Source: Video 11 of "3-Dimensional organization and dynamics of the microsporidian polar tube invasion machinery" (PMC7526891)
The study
The authors use serial block-face electron microscopy and high-speed live imaging to study the polar tube (PT) of microsporidia, single-celled parasites. The PT is coiled inside the dormant spore and is fired out to carry cargo into a host cell. Here firing is triggered in vitro, with no host cells.

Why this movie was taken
To follow nuclear material during germination. Anncaliia algerae spores (two nuclei each, about 0.7 µm across; PT about 100 nm wide), grown in Helicoverpa zea larvae, were pre-stained with the DNA dye NucBlue, put in germination buffer and placed on a coated slide. Single panel, greyscale; bright signal is taken to be NucBlue fluorescence. The PT has no label of its own. Methods for this assay: widefield, 40x oil objective, 20 frames per second (about 0.05 s apart), 45 ms exposure. A clock in seconds is printed top left; scale bar 10 µm. The file opens with a title card and has many repeated frames.

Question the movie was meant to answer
How do the position, shape and speed of the NucBlue signal change over time when a spore germinates?

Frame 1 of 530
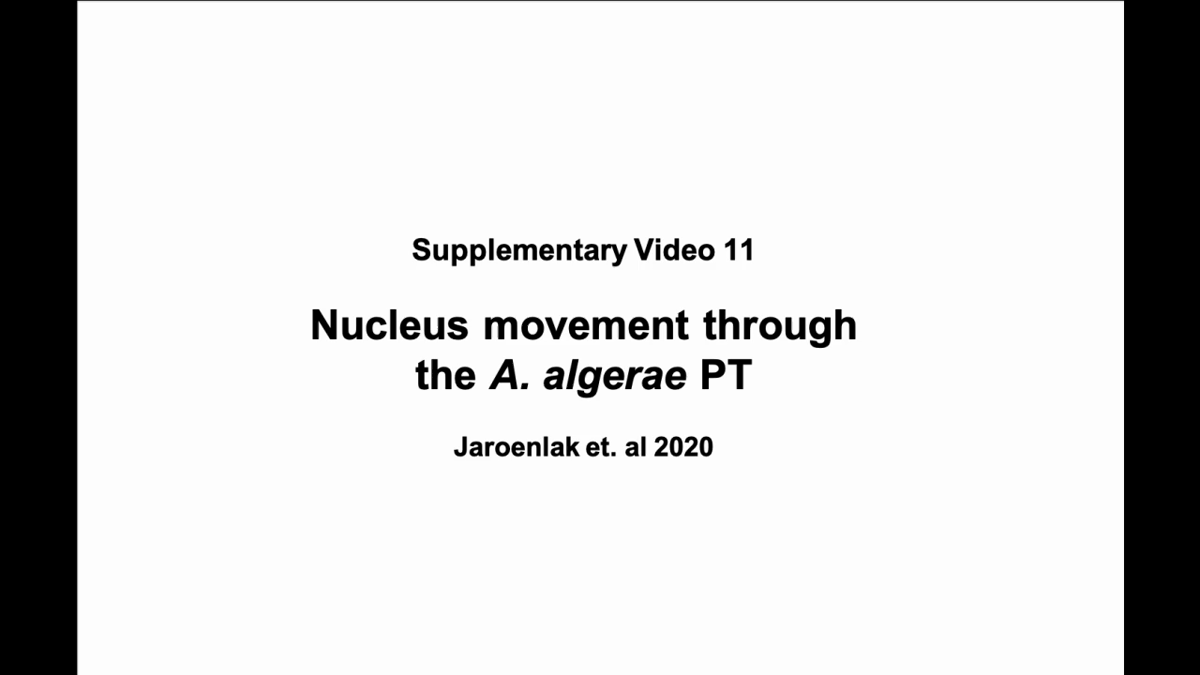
Anncaliia algerae is a microsporidian, an intracellular parasite that survives outside its host as a dormant, thick-walled spore. Inside lie the infectious cytoplasm (sporoplasm), two nuclei, a posterior vacuole and a polar tube coiled beneath the wall and attached at the anterior end. In the accepted model, a germination cue causes water influx and swelling, pressure builds against the rigid wall, and the tube bursts out at the apex, probably by everting like a turned-out glove finger. The sporoplasm then travels through it, normally into a host cell. What supplies the force throughout, and how the vacuole contributes, is less settled.

The experiment probes the cargo's hardest constraint: nuclei about 0.7 µm across must pass a tube about 100 nm wide, so they should have to deform severely, unless the tube wall also stretches. NucBlue binds DNA, so its signal should report where the nuclear material is, how elongated it becomes and how fast it moves. The unlabelled tube can only be inferred from that path, and with no host cell present, any exit will be into buffer.

This opening frame is only a title card naming nuclear movement through the tube; it shows no spore, so the system's starting state cannot yet be judged.

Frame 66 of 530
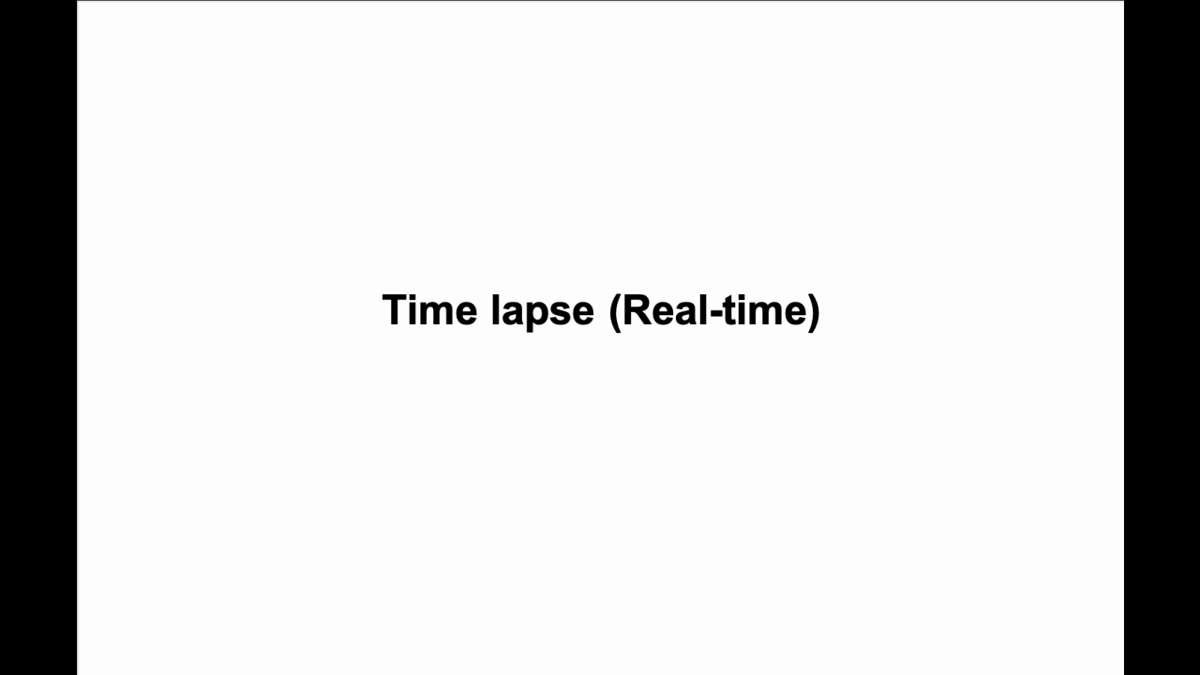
No spore is in view yet, so the system's state is still unknown; this is a second title card, announcing that the coming sequence plays in real time. That matters for the biology, because it means the pace of nuclear transport on screen should match the pace in the spore, with the printed clock as the check. In other work on microsporidia, tube firing is very fast, typically finished within about a second or two of the apex rupturing. At roughly 0.05 s between exposures, a whole firing event would span only a few tens of images, and nuclear material moving at tens of micrometres per second or more would travel a micrometre or more during a single 45 ms exposure. A streaked NucBlue signal could therefore reflect motion blur as well as a truly stretched nucleus, and elongation will be most convincing where the signal slows or stops.

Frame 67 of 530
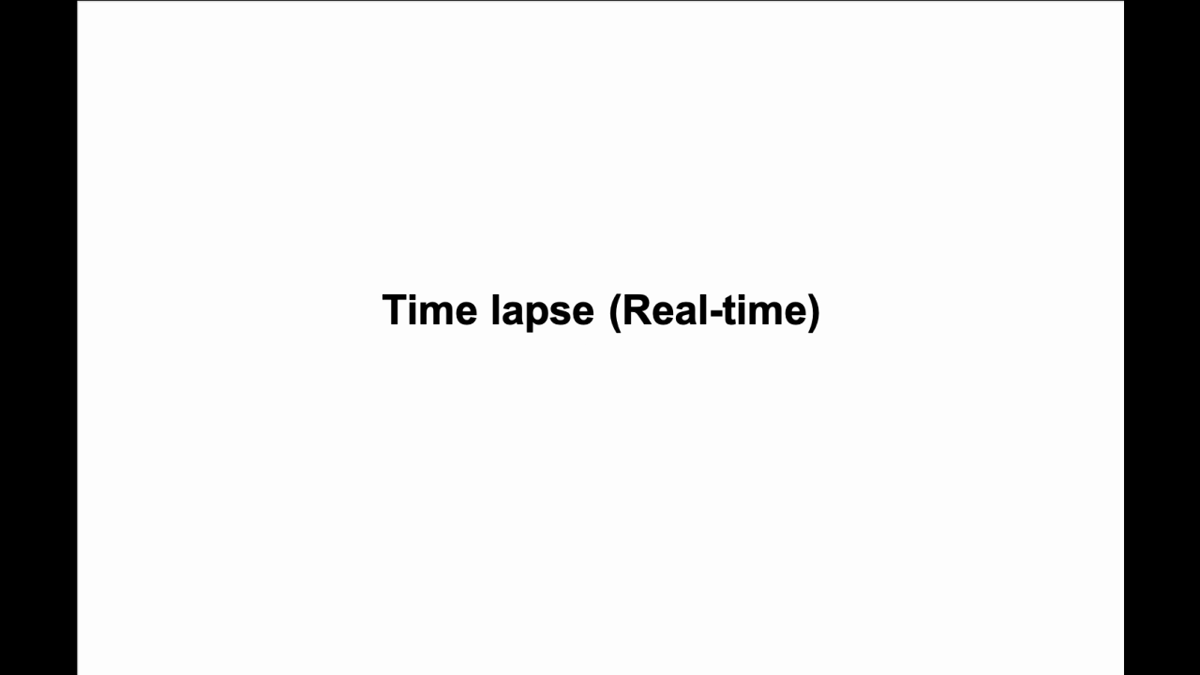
The spores are still out of view: the same real-time title card is held from the previous frame, so this interval says nothing about whether germination has begun or where the nuclei lie. The unchanged card is a pause added in editing and should not be counted as a lag before firing; any delay between the germination cue and tube release can be judged only from the printed clock once spores appear. The first informative image will be the one that shows whether the NucBlue signal is still compact within a spore, as expected before discharge, or already displaced from it.

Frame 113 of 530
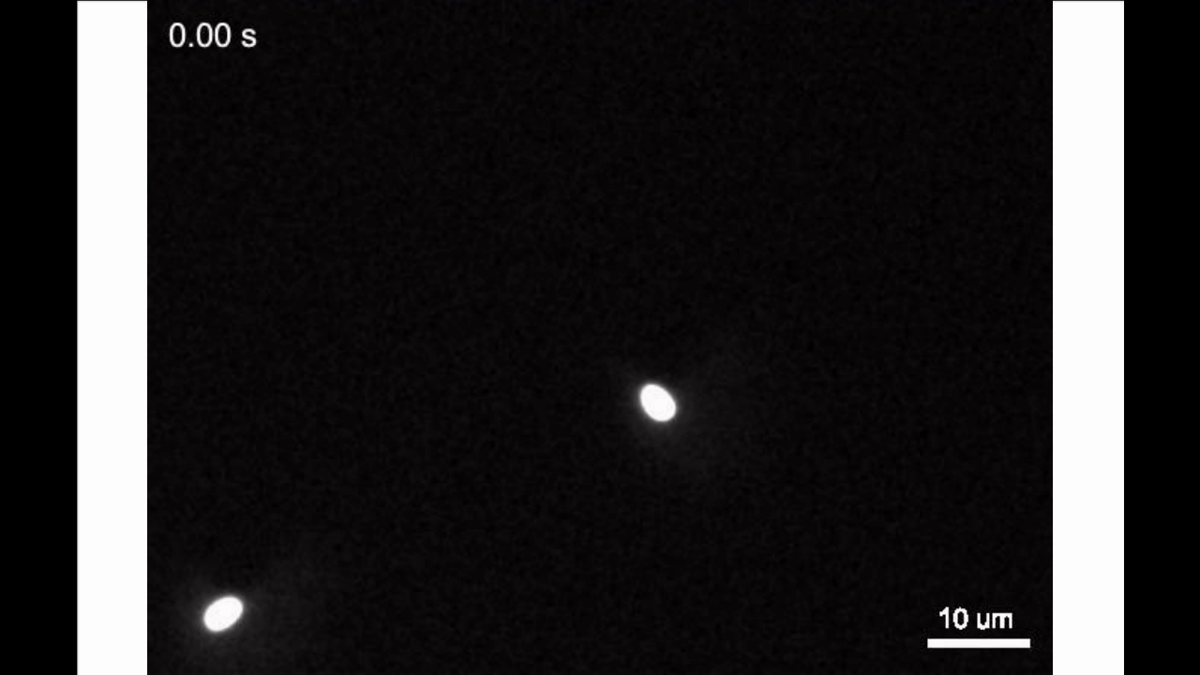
Two spores have come into view, and neither shows nuclear material outside it: at 0.00 s on the printed clock, all distinct signal is confined to two smooth ovals, with no bright body or track in the buffer between them. Each oval is roughly 4 by 3 µm, about the size of a whole A. algerae spore and far larger than a 0.7 µm nucleus. The signal therefore fills the spore outline and cannot show the two nuclei separately. Dye held in the wall or cytoplasm, wall autofluorescence, or glare from saturated nuclei could all contribute. This tempers my first note: NucBlue can locate nuclear material once it leaves the spore, but not inside it. A spore that discharged before the clip, with its cargo now beyond the field, might look much the same.

Water influx and pressure build-up may already be under way behind the rigid wall, but this image cannot show them. Nor can it rule out an unlabelled tube already emerging. Zero on the clock is the start of the clip, not necessarily the moment of triggering.

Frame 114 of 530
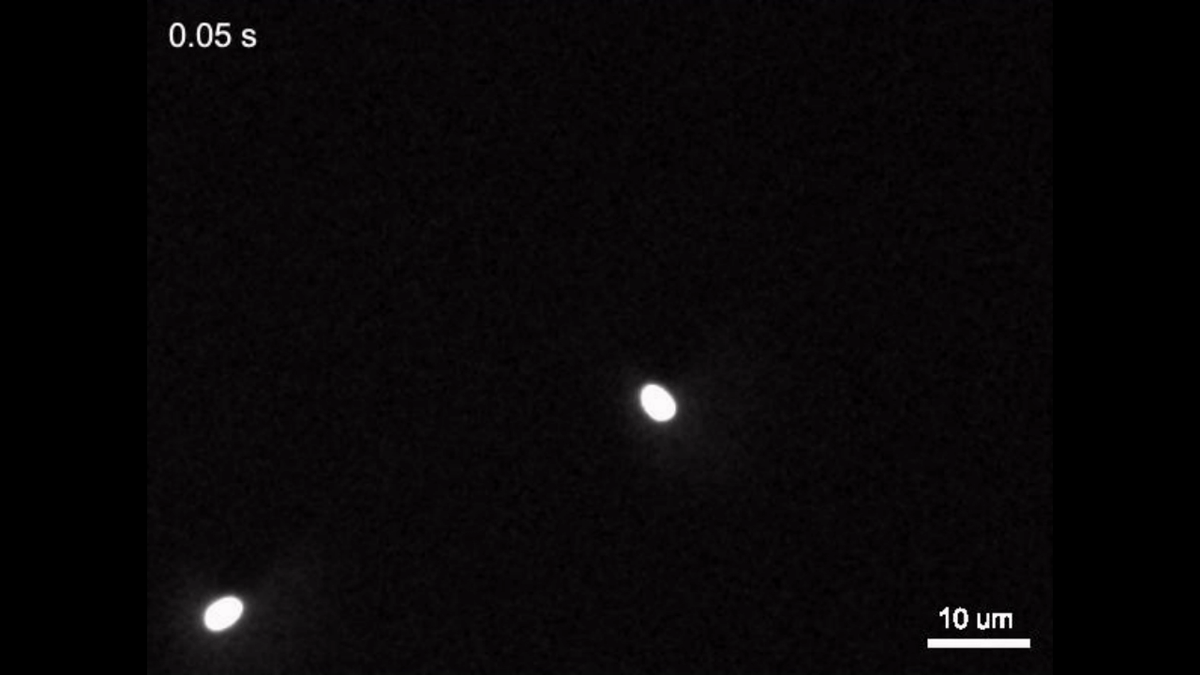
Neither spore releases visible nuclear material by 0.05 s. Neither NucBlue oval has changed in position, outline or apparent brightness over this single exposure step, and no DNA signal has appeared in the buffer around them. Nuclear material travelling at tens of micrometres per second would have moved a micrometre or more in this time, so a discharge already under way outside either spore should show as displaced signal, unless it were too faint or out of focus.

The stillness does not mean the spores are inactive, nor does a bright oval prove that the nuclei are still inside it. Water entry and rising pressure would probably leave the outline almost unchanged, because the wall is stiff, and the oval is too bright to reveal nuclei shifting inside. An unlabelled tube could also be extending ahead of its cargo. This interval therefore serves as a baseline for recognising nuclear exit, and does not show how close either spore is to firing.

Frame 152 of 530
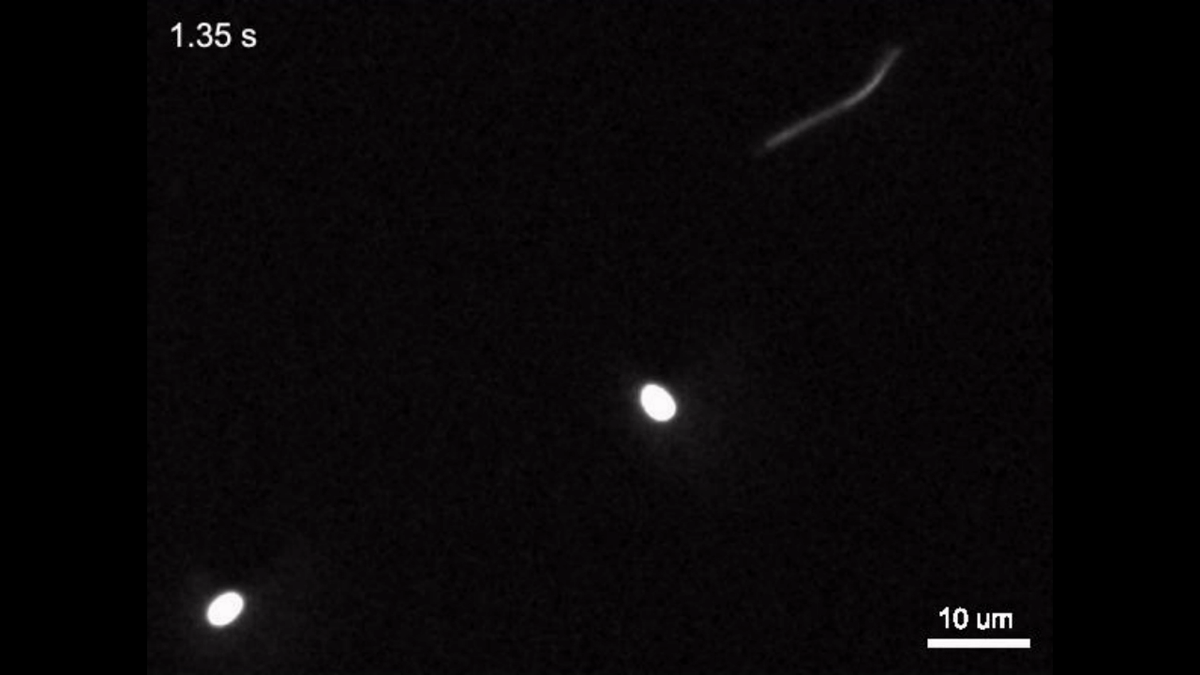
One spore, the one farther from the scale bar, has fired, and its nuclear material has crossed the buffer in under a second. At 0.25 s a thin NucBlue thread leaves one pole, presumably the apex, reaching about 10 µm; by 0.50 s its front lies roughly 70 µm along its path, an average near 240 µm/s. From 0.70 to 1.35 s it only creeps, at about 10 µm/s, to about 85 µm. The dark gap behind it is presumably spanned by the unlabelled tube.

Motion blur probably adds about 10 µm to the faint 29 µm streak at 0.50 s, but not to the 16–17 µm filament that persists once slow. The DNA is therefore truly stretched, as narrow confinement requires. The leading 6–7 µm carries about 1.5 times more signal per length than the rest, so each part holds roughly half the DNA; two nuclei in tandem would fit, but uneven packing of one mass would too.

Other work on A. algerae reports such a pause about three-quarters of the way along the tube, explained either by late opening of the tip or by a dip in driving force [PMC10381864]. The fired spore remains saturated, but its outline shrinks by about 10% and its halo dims by about 30% while the neighbour barely changes, as expected if nuclear DNA supplied only part of its glow.

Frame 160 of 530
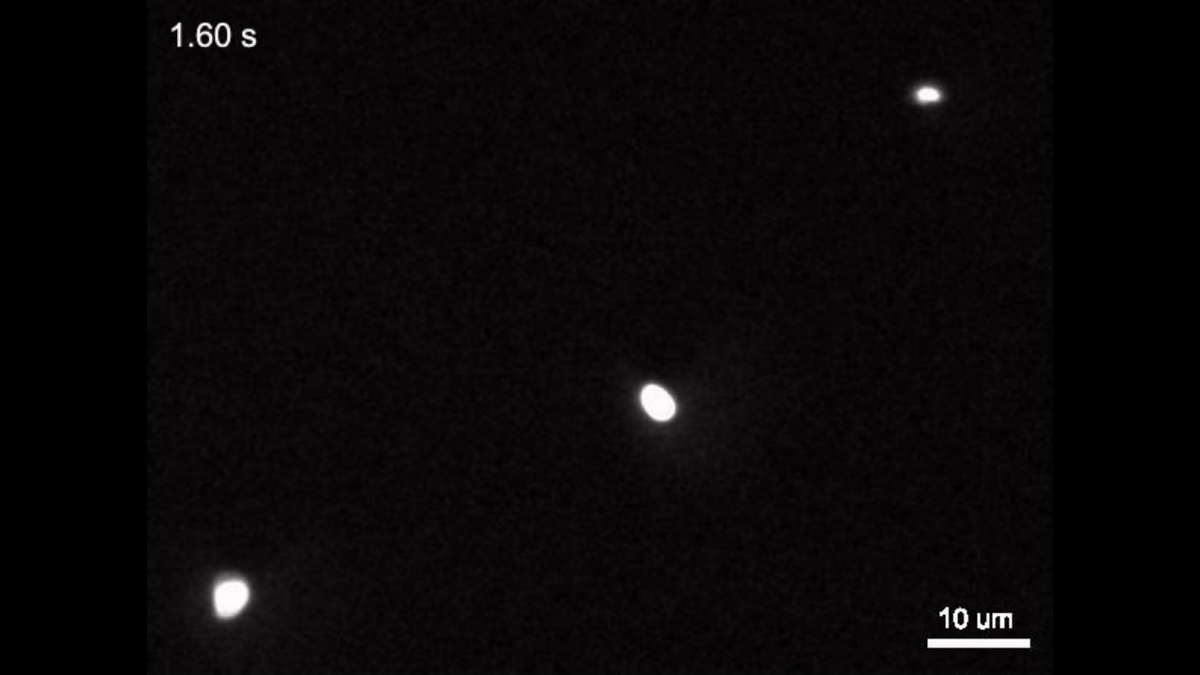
The nuclear material has broken out of its stall and apparently left the tube: from 1.45 to 1.50 s the NucBlue front rounds a hook of about 14 µm (near 270 µm/s), with a small bright dot already at its end, while the rear has hardly moved, so the DNA is drawn out again. By 1.55 s the rear has caught up across most of that length, at some 300 µm/s or more, leaving a faint hook, and a compact spot of 2–3 µm persists at 1.60 s. The total NucBlue signal stays nearly constant from filament to spot, so the brightening reflects DNA concentrating, not added dye binding. The collapse shows that confinement has ended, but the spot is too bright to tell recoil into rounded nuclei from folding of a still elongated mass. A droplet of sporoplasm around it would be unlabelled.

The renewed speed argues against the stall being a simple, lasting loss of driving pressure. In the label-free movie of this species from the same study (S3 Video), the tube stops lengthening about 0.6 s before cargo emerges, which favours late opening of the tip over completion of eversion as the release step here, though this tube is invisible. The fired spore begins to shift at 1.55 s and moves about 1 µm more by 1.60 s while its neighbour stays still, perhaps a recoil through the tether.

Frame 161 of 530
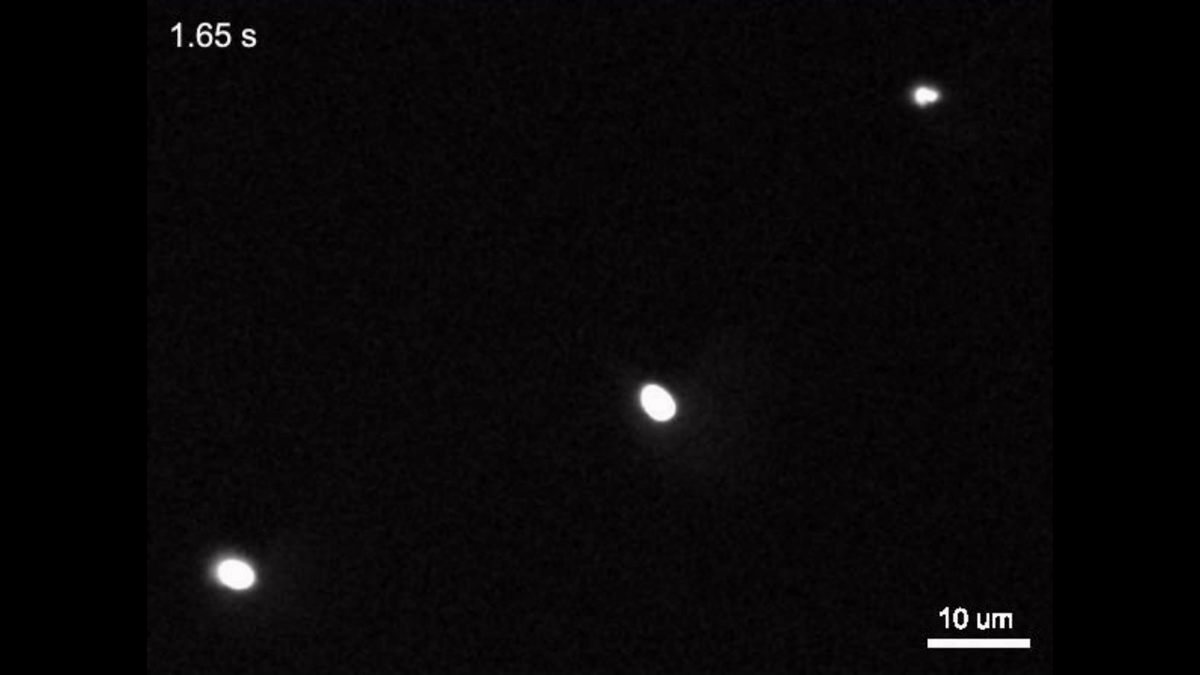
The fired spore is being turned and dragged while its delivered nuclear material settles. Between 1.60 and 1.65 s the emptied shell moves about 2 µm, partly toward the ejected cargo, and its long axis swings by at least about 50° from where it lay before the recoil. The squarish outline at 1.60 s was probably that rotation smeared within one exposure. This is too large for Brownian motion of so big a body, and the neighbour stays still, so stage drift is excluded. The force is probably mechanical, from tension or untwisting in the unlabelled tube, or from residual outflow, acting on a spore weakly held by the slide. In the label-free movie of this species (S3 Video), the wavy tube straightens as cargo leaves, so tension at that moment is plausible, although that spore does not visibly move. Local flow remains possible.

At the far end, the NucBlue spot stays in place but now has two lobes about 1 µm apart. Two nuclei of roughly 0.7 µm lying side by side would fit, but so would one folded or refolding DNA mass. Its lack of onward travel supports my earlier reading that transport has ended.

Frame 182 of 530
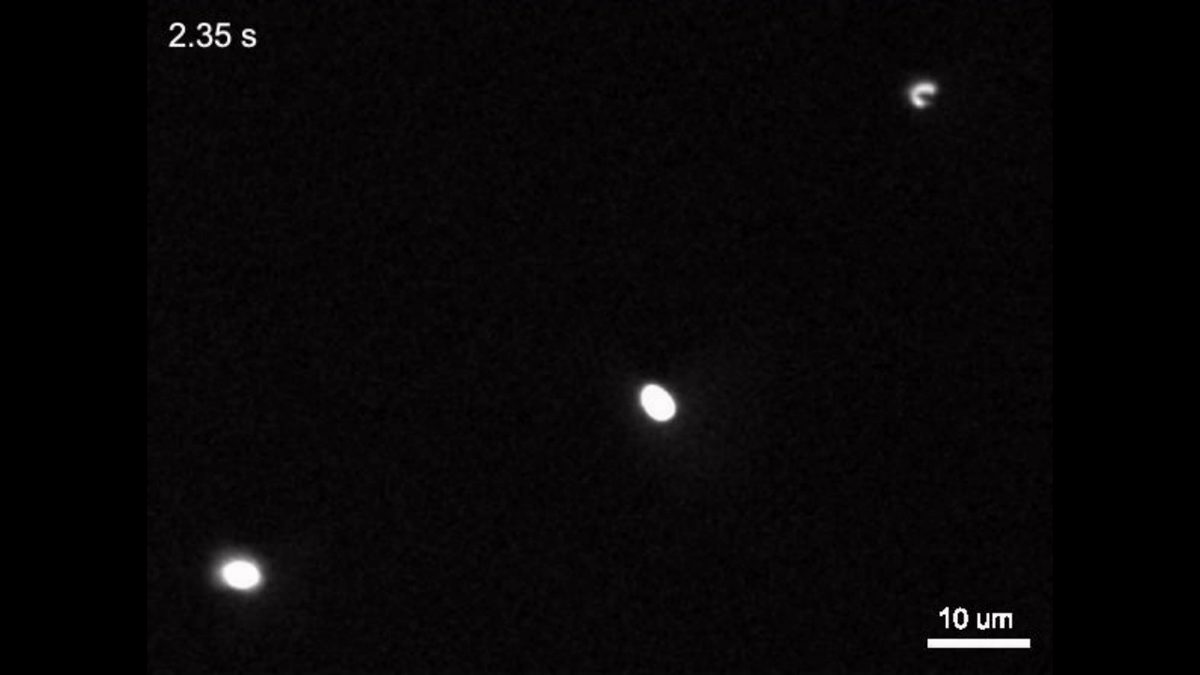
The delivered nuclear material is relaxing in place, but not yet into two round nuclei. The paired lobes open from about 1.75 s, and by 1.85 to 1.95 s the NucBlue signal forms a curved band around a dark centre, which persists to 2.35 s as a clear C about 2.5–3 µm across. DNA curled around the edge of an unlabelled sporoplasm droplet would fit, probably with a vacuole or other DNA-free cytoplasm in the middle; in the label-free movie of this species (S3 Video), the cargo emerges as a compact droplet of about 2 µm or slightly more. A coiled filament still in the tube tip, or defocus, could contribute to the shape. The band is roughly 3–4 µm long, so the DNA has shortened considerably from its 16–17 µm filament, but part of its compaction into a spot was folding. Total signal falls by only about a tenth, so this is rearrangement of the same DNA, with perhaps some fading.

The fired spore rocks by less than about 1 µm until roughly 1.85 s, then nearly stops, so the pull or recoil has largely dissipated while nuclear reshaping continues. Its neighbour has released no visible DNA.

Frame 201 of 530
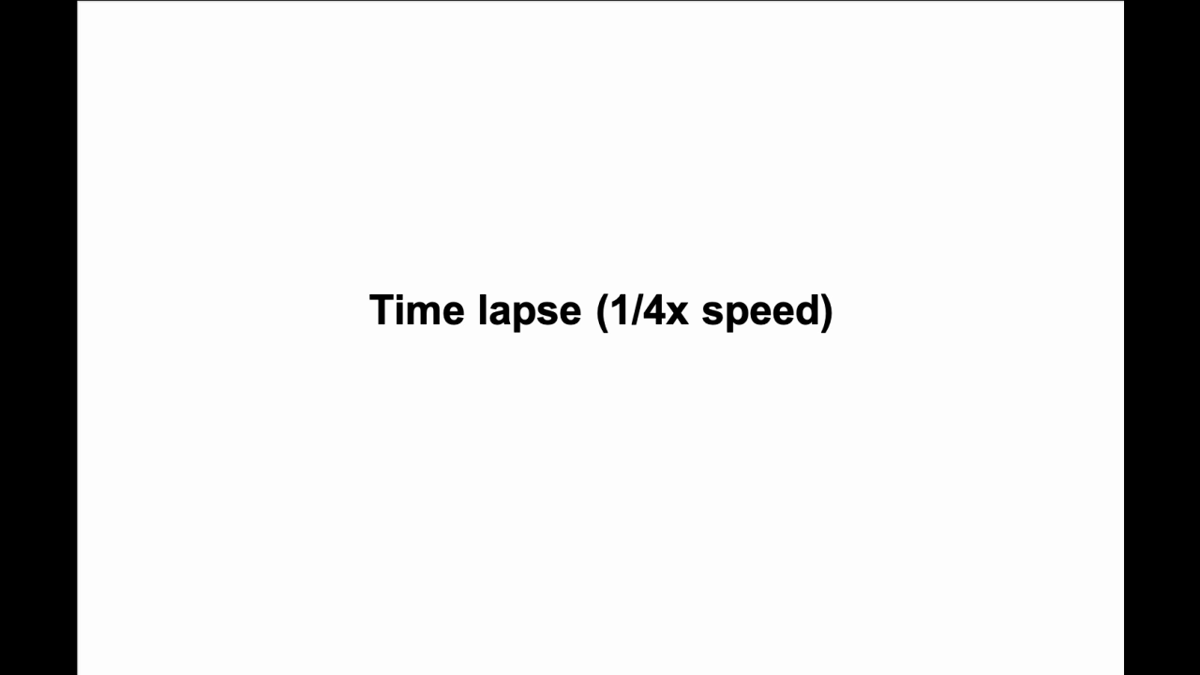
No new step in germination can be read here, because the spores have given way to a title card announcing a quarter-speed sequence. The last state seen, at 2.35 s, is one fired spore with its nuclear material curled into a C about 82 µm away in a straight line, and a neighbour with no visible DNA release. Whether that DNA later rounds up into two nuclei therefore remains open.

The next sequence is probably the same firing replayed, so if the clock returns to 0.00 s it should not be counted as a second spore germinating or as evidence that the pattern is reproducible. Slower playback also adds no time resolution: nuclear material moving near 250 µm/s still travels over 10 µm per exposure. It could, however, make the order of events easier to check, especially whether the stretched DNA stalls before the final surge and whether the spore moves only once the cargo is gathering at the far end.

